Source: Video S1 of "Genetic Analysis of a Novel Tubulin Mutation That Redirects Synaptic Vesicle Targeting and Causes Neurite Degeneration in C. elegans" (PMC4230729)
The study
The authors study gm379, a missense mutation (glycine 416 to glutamic acid) in mec-12, an α-tubulin gene highly expressed in the six touch receptor neurons of the worm. They examine what it does to synaptic vesicle transport and to the structure of these neurons in living animals.

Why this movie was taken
It is part of the description of neurite shape in the mutant. A live mec-12(gm379) adult hermaphrodite was partially immobilized with microbeads, so its body-wall muscles could still contract, and the neurite of a PLM touch neuron was filmed. The image is a single greyscale fluorescence channel; bright signal is the neuron. The marker is probably GFP expressed in touch neurons (zdIs5, Pmec-4::GFP), used elsewhere in the same figure, but the caption does not name it. One panel, 30 frames, some of them repeats. No clock or scale bar is printed; the frame interval, scale and which end is anterior are not stated. There is no wild-type control in this file.

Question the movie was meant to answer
What happens, if anything, to the shape of the PLM neurite and of features along it while the animal moves?

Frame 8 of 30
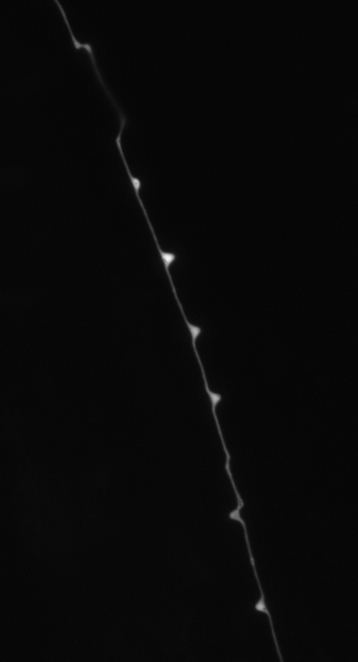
The PLM touch neuron sends a long, thin process forward along the side of the body, embedded in hypodermis and held to the cuticle, where MEC-4 channels respond to gentle touch. In wild-type worms this process runs nearly straight, filled with cross-linked 15-protofilament microtubules built from MEC-12 α-tubulin and MEC-7 β-tubulin. These serve as tracks for vesicle transport and probably stiffen the neurite against the shortening and stretching that body-wall muscle imposes at each bend. The gm379 substitution alters MEC-12; because the muscles here can still contract, the movie tests whether the mutant neurite keeps its shape under that load.

At this moment the neurite is continuous and fairly extended, but already misshapen. Six bright swellings sit along it, each tapering into thin process on both sides and bulging to one flank, four one way and two the other. The first four are evenly spaced; the gap from fourth to fifth is about one and a half times wider and holds a kink of its own. Other small sharp kinks lie beyond the swellings. The signal, probably cytosolic GFP, reports local cell volume, so the swellings could be true enlargements or tightly folded neurite seen as one mass; the first has a faintly dimmer centre, fitting a small loop or an organelle excluding the marker. The faint stretch near one end probably leaves focus. One frame cannot show whether the muscle is contracted or these shapes are permanent.

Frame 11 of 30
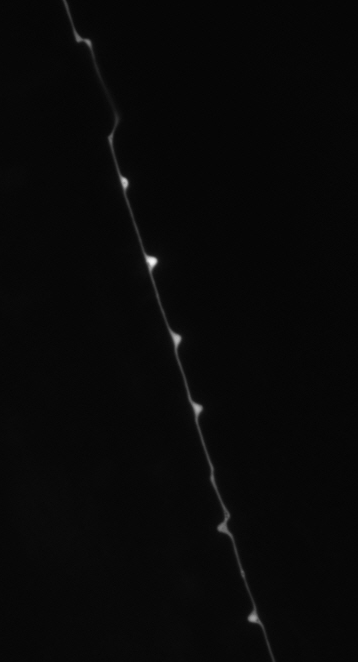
The worm's body is straightening and lengthening slightly beneath the neurite, and the PLM process is carried along, probably as body-wall muscle in this stretch relaxes. After almost no change at first, the swellings spread apart mainly in the last step. The span from first to last grows by roughly 3%, with the middle intervals gaining most, and the process loses its gentle bow. A pure shift of the animal would not change the spacing, though a tilt relative to the focal plane could account for some of it.

All six swellings survive this small stretch at the same sites and on the same flanks, and the sharp kinks persist too. They do yield a little: in the last step the first four bulges reach about a tenth less far sideways, and the kink between the fourth and fifth swellings flattens by about a fifth. Partial opening of folds would do this, but rotation of the body could also make the bulges look smaller. The deformities are therefore stable in place but not rigid, and so little extension cannot tell permanent enlargements from folds that would open under greater stretch. Their fixed order fits parts of the neurite held to surrounding tissue, rather than cargo travelling along it.

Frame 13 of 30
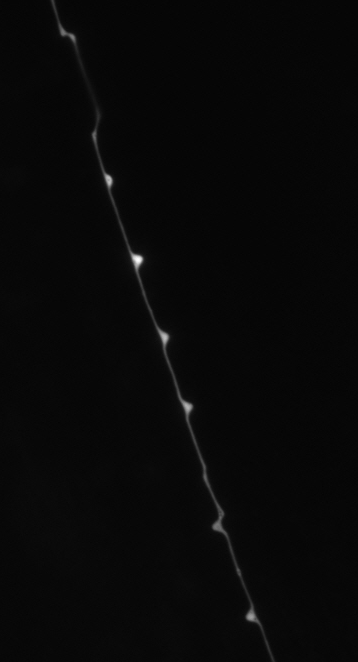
The body segment carrying the PLM process swings slightly and barely lengthens further, so the neuron is mostly being moved by the worm rather than changing shape itself. The process turns by only a degree or two, and the span across the six swellings grows by about 1%, all in the first step and shared across the intervals. That is close to measurement error, and a small tilt could produce it, so the stretch seen earlier has nearly levelled off.

Each swelling keeps its flank, outline and relative brightness, and the sharp bends between them also remain. The small dim centre in one swelling persists through the body's shift, which makes it a real feature of that site: a tight loop or an excluded organelle remains possible. Swellings and kinks move together with the process, consistent with attachment to surrounding tissue. Such slight strain still cannot reveal whether the swellings are folds able to open.

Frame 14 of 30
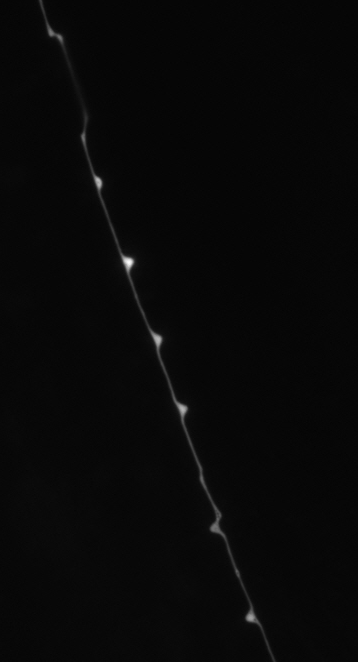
The worm's body swings a little further and carries the PLM process with it, but the neuron itself hardly deforms. Displacement grows steadily from almost nothing at the swelling nearest one end of the process to its largest toward the other end. That gives a turn of about one degree, as if this stretch of body pivoted on a point the beads hold still. The span across the six swellings changes by less than 1%, within measurement error, so the muscle is probably bending the animal elsewhere rather than shortening or stretching the tissue beside this process.

Swellings and sharp bends ride along in register, each swelling keeping its flank and shape, which again fits attachment to the surrounding tissue. The faint dim centre of the first swelling is still there. With no clear load along the process, this step cannot test whether the swellings would unfold.

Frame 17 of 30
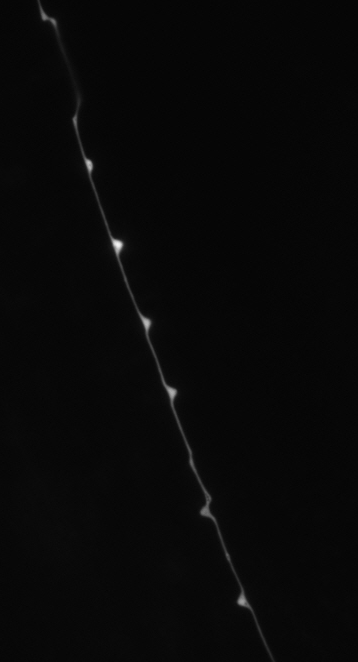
The worm now slides this stretch of its body mostly along its own long axis, and the PLM process travels with it as one unit. All six swellings are displaced by nearly the same amount, with the fastest step last. The span across them is unchanged, and a turn of about half a degree appears and then reverses. Muscle is therefore probably shortening or bending the animal outside the field and pulling this segment along between the beads. The pivot suggested in the last note was at most momentary, since that end of the process now moves as far as the rest.

The swellings and sharp bends keep their order and flanks. Slight softening of the bulges partway through is gone by the end, so it reflects focus or motion, not remodelling. Axial movement without lag or bunching fits a neurite carried by its surrounding tissue, but with no net strain the fold-or-enlargement question stays open.

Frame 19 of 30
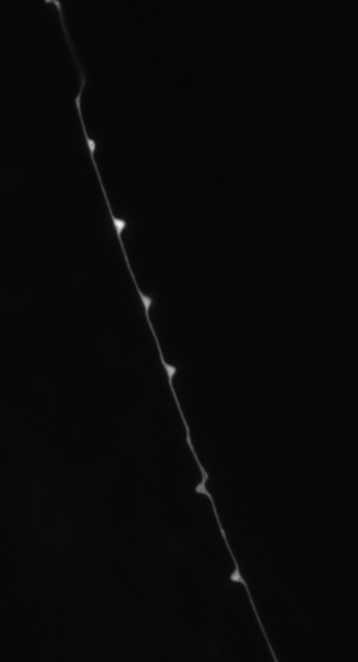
The worm keeps sliding this stretch of body along its own axis in the same direction, and the PLM process now shortens very slightly as it goes. The displacement, about 4–5% of the six-swelling span, is spread over both steps. Along the axis the trailing swelling moves roughly two-fifths further than the leading one, so the span shrinks by about 1.5% while the process turns by just under a degree. The loss builds over both steps and is shared among the intervals, so body-wall muscle in this stretch is probably beginning to contract, although a tilt in depth could mimic it.

The mutant neurite takes up this small compression without visible new kinks or clear growth of the swellings, whose flanks and outlines persist. The faint dim centre of the first swelling has stayed throughout, so it is a lasting feature of that site. Folds that close under load would need stronger shortening to show.

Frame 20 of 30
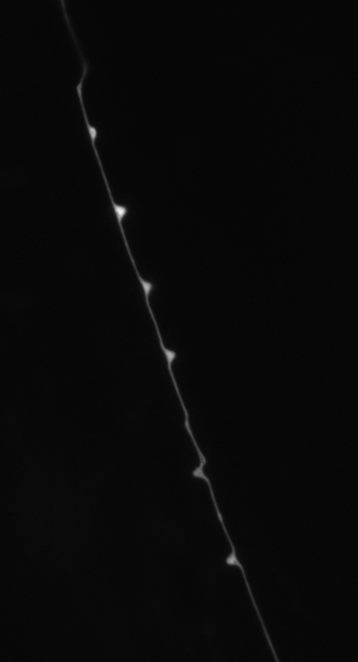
Body-wall muscle in this stretch of worm is probably still contracting, because the neurite shortens a little more as it slides the same way. The slide is slightly faster than in the preceding steps, at about 3% of the six-swelling span in one step. Along the axis the trailing swelling moves nearly half as far again as the leading one, and the sharp bend ahead of the first swelling moves least, so the gradient extends past the swellings. The span drops by about 1% as the process turns half a degree. That is small alone, but it continues the earlier loss, which makes compression more likely than measurement error; progressive tilt remains possible. Together these losses undo about half of the earlier stretch.

The swellings keep their flanks and tapered outlines, and no new kink forms. The mutant neurite therefore follows mild shortening much as it followed mild lengthening, its existing deformities changing only slightly. Whether they are folds or enlargements remains unresolved.

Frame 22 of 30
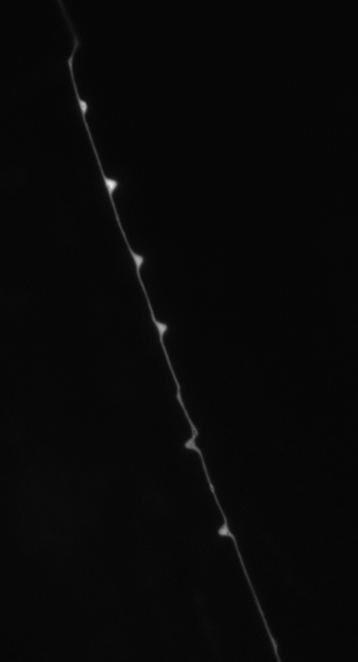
The worm keeps sliding this stretch of body along its own axis in the same direction, but the neurite has almost stopped shortening. The PLM process travels about 3% of the six-swelling span in each step, as fast as just before. The trailing swelling now moves only slightly further than the leading one, against nearly half as far again before. The span falls by about half a percent, within measurement error, and the process barely turns. Muscle in this stretch has therefore probably stopped contracting further and is holding its length, while contraction or bending elsewhere still pulls the segment along.

All six swellings and the bends between them keep their shape and flanks, so this transport does not remodel the mutant neurite. The slide also brings into view a small sharp bend beyond the last swelling, after a long, smoother stretch. The deformities thus extend past the six swellings, less regularly spaced there. Without strain, the fold-or-enlargement question goes untested.

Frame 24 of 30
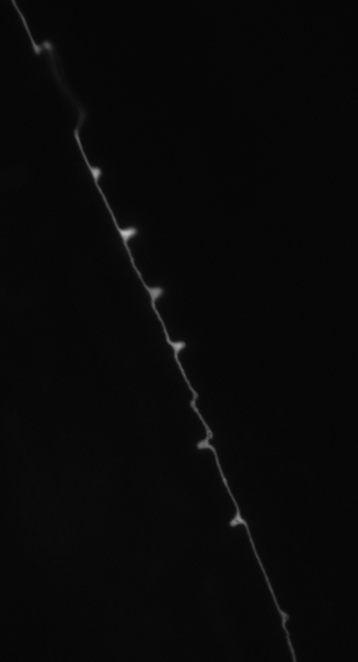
Body-wall muscle probably contracts strongly now, giving the first substantial compression of this neurite. The span across the six swellings falls only about 2–3% at first, then drops abruptly to a total near 16%, while the process turns about 4°. The end that had been leading the slide is pulled back toward the other swellings, while the last swelling moves only about a quarter as far. The first three intervals lose 18–19%, the fourth 15% and the last 11%, so the load is uneven. Tilt alone would need roughly 30°, unlikely with so much of the process in focus. In wild type, lateral touch axons such as ALM lie near the neutral bending axis and strain little as the worm bends (PMC5298879), so muscle may be shortening both sides of the body or bending a rolled worm; neither is visible here.

The mutant neurite folds at its existing deformities. The first four swellings project about a third further sideways while narrowing along the process, the kink between the fourth and fifth doubles its amplitude into a zigzag, and fine waves appear in the thin segments. The sixth swelling, solid until now, splits into two lobes separated by a dim line, and the first loses its dim centre. Thin segments also carry 10–25% more marker per length, so some shortening is stored in waves too fine to resolve or in thickening. All this happens at the original sites, suggesting fixed, compliant places. Touch axons lacking microtubule bundles are not misshapen (PMC5298879), so abnormal bundles may bend or twist the neurite rather than merely stiffen it less. The lobes and longer bulges favour folds or loops; squeezed enlargements remain possible, and reversibility is untested.

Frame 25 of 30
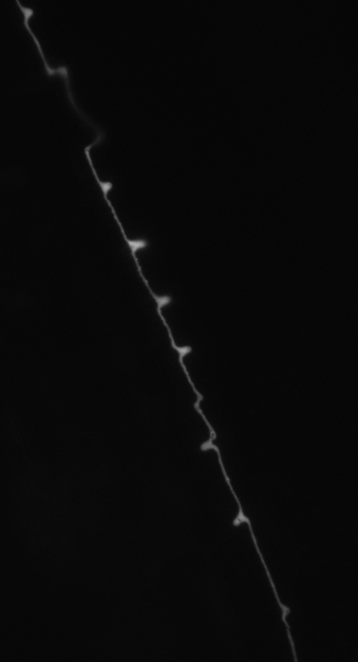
Body-wall muscle probably keeps contracting here, more gently than in the abrupt step before. The six-swelling span loses about another 4–5%, now spread more evenly and extending past both end swellings. Tissue converges from both sides on a nearly still region around the fifth and sixth swellings, which fits local shortening better than a pull from one end.

The mutant neurite stores part of the excess length sideways. The first four swellings reach further out, thin segments between swellings take on sharper, closely spaced waves, and the faint stretch bows out with a tighter hook at its near end. The visible waves lengthen the thin path by only 1–2% between the upper-amplitude swellings and about 6% in the zigzag, so much of the loss must lie in the swellings, in unresolved folds or in thickening. Such short waves suggest a flexible neurite tethered at intervals by surrounding tissue. In β-spectrin mutants, the ventral AVM touch axon buckles under compression while the lateral ALM does not (PMC5298879), so low tension could contribute alongside abnormal microtubules. Further waves favour buckling, but whether the swellings themselves are folds awaits relaxation. Another swelling enters view beyond the faint stretch, so the deformities continue that way too.

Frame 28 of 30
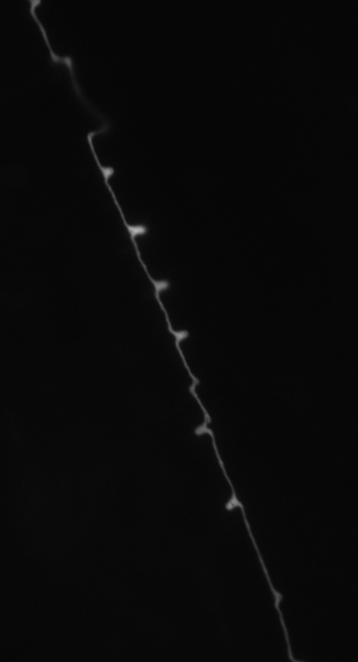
Body-wall muscle probably reaches peak shortening here and then begins to relax. Tissue keeps converging from both ends at first, and the six-swelling span loses about 2% more, mostly in the first step. In the last step the whole segment slides back along the body axis toward the faint stretch. The first swelling, at that leading end, moves about 1.4 times as far as the sixth, so the span regains about 1% as the process turns one degree. Each change is small, but the same reversal extends beyond the six swellings, which makes measurement error less likely.

During this slight release the fine waves in the thin segments become smoother, as expected of shallow elastic buckles, though faster motion could blur them. The sideways swellings and sharp bends stay almost unchanged, so they probably need more extension to open, or are partly permanent. The dim line dividing the sixth swelling into two lobes persists, still compatible with a fold or loop there. Another sharp bend is entering view past the small one beyond it.

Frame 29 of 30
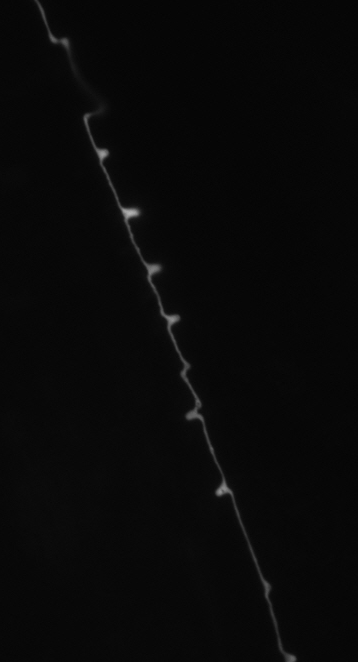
Body-wall muscle is probably still relaxing in this stretch, but only slightly. The worm slides mainly along its axis toward the faint stretch, by about 5% of the six-swelling span. The first swelling moves a little further than the last, and the small bend beyond them moves least, so the neurite regains under 1% between the swellings and about 1% over the longer stretch. Each gain is near measurement error, but they continue the previous release; the process also turns about one degree. Most of the earlier compression remains.

The sideways swellings and zigzag bends stay folded over, still consistent with either incomplete unloading or partly permanent shape. Fine waves between the first four swellings remain visible, but their sideways amplitude falls by roughly another tenth, as expected if shallow buckles relax elastically while the tissue lengthens. The bend entering view beyond the small one now shows a bright sideways bulge, extending the mutant's deformities further along the process.

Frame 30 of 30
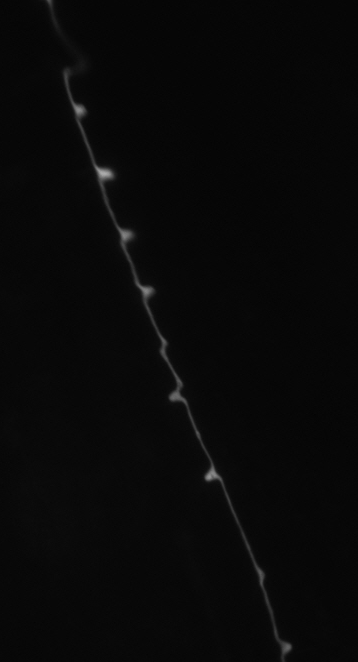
Body-wall muscle probably relaxes substantially now, giving the first clear release of this neurite. The worm's tissue slides toward the faint stretch, with the first swelling moving more than twice as far as the sixth. The six-swelling span grows by roughly 9% with almost no turning, too much for measurement error, regaining about a third of the length lost since the abrupt compression. The interval between the fourth and fifth swellings, which holds the zigzag, gains most, closely followed in proportion by the third-to-fourth; the bends beyond the sixth hardly separate.

As the mutant neurite lengthens, the zigzag between the fourth and fifth swellings loses about a third of its amplitude and the thin segments straighten. Focus or motion softens the image, but the wider spacing supports some real unbuckling. The first four swellings become broader along the process and less finger-like, partly reversing their squeezed shape; they reach sideways about as far as when compression first passed through a similar length. The two lobes of the sixth stay distinct. All keep their sites and flanks, so compliant, fixed deformities bend reversibly with muscle activity, at least in part. Permanent enlargements remain possible because the movie ends before full extension, and without wild type it cannot attribute this to altered MEC-12.

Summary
The PLM touch neuron's process lies in lateral hypodermis, attached to cuticle, so it must follow each change in body length that muscle produces. In this mec-12(gm379) worm, the process carried swellings and sharp bends from the first frame. Mild extension separated the six main swellings by about 4–5% between frames 8 and 14; the swellings and the kink between the fourth and fifth flattened slightly. The worm then carried the neurite along its axis with slight shortening (frames 15–22). Around frames 23–25, probably as muscle contracted, the six-swelling span fell to over 20% below its frame 14 length. Swellings narrowed axially and projected sideways, the first four by about half as far again, bends tightened, thin segments became wavy, and the sixth swelling split into two lobes. Shortening peaked at frame 27, near 24%; partial release followed, clearest at frame 30, when the span was still about 16% below frame 14. Swellings broadened and the zigzag partly opened. The deformities kept their order and flanks throughout, behaving like compliant sites fixed to surrounding tissue. Real time is unknown because no frame interval is given.

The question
The movie clearly shows that the mutant neurite changes shape as the body changes length: in small, graded amounts under mild strain (frames 8–22), strongly under compression (24–27), with partial reversal during release (28–30). The main features deform in place; apart from fine waves and the sixth swelling's two lobes, none visibly forms within the followed stretch, disappears or travels along it. Other swellings and bends only enter view.

It answers only partly what the swellings are. Their sideways reach follows body length in both directions and one resolves into two lobes, which favours folds or loops, especially with the zigzag opening and closing. Squeezed enlargements remain possible because full re-extension is not shown. Visible waves account for only part of the lost length; thin segments also gained marker per length, so unresolved folding or thickening contributes. Muscle activity is inferred, and tilt or rotation could explain the small changes. One animal without a wild-type control cannot tie this behaviour to gm379.

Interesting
1. The first four swellings bulge to one flank and the next two to the other, and each keeps its side under load. Local attachments or microtubule-bundle twist may bias bending. In other work, touch axons lacking microtubule bundles stay smooth while some with abnormal cytoskeleton form loops, and torque was proposed as a cause, including for this allele (PMC5298879). The pattern is clear here; its cause is a guess. Co-imaging attachment proteins and reconstructing the same sites by serial electron microscopy would test it.

2. Compression was uneven: from frame 14 to 25, the first three intervals shortened by about a quarter, the fifth by about 17%, and the first four swellings also lengthened sideways most. Either the body shortened unevenly or neurite coupling differs locally. Wild-type lateral ALM axons strain little during bending (PMC5298879), so how a PLM process lost this much length is itself unexplained; a rolled posture is one possibility. I am fairly sure of the gradient, less of its origin. Labelling muscle or cuticle landmarks in three dimensions would separate these.

3. Thin segments formed waves several times shorter than the swelling spacing, suggesting buckling at two scales: tethered, flexible segments between larger weak sites. Their amplitude fell steadily during release, as elastic buckles would. Confidence is moderate because blur affects visibility. Faster volumetric imaging in wild type, rescued mutants and spectrin mutants, with microtubule and membrane labels, could test this and show whether swellings unfold.

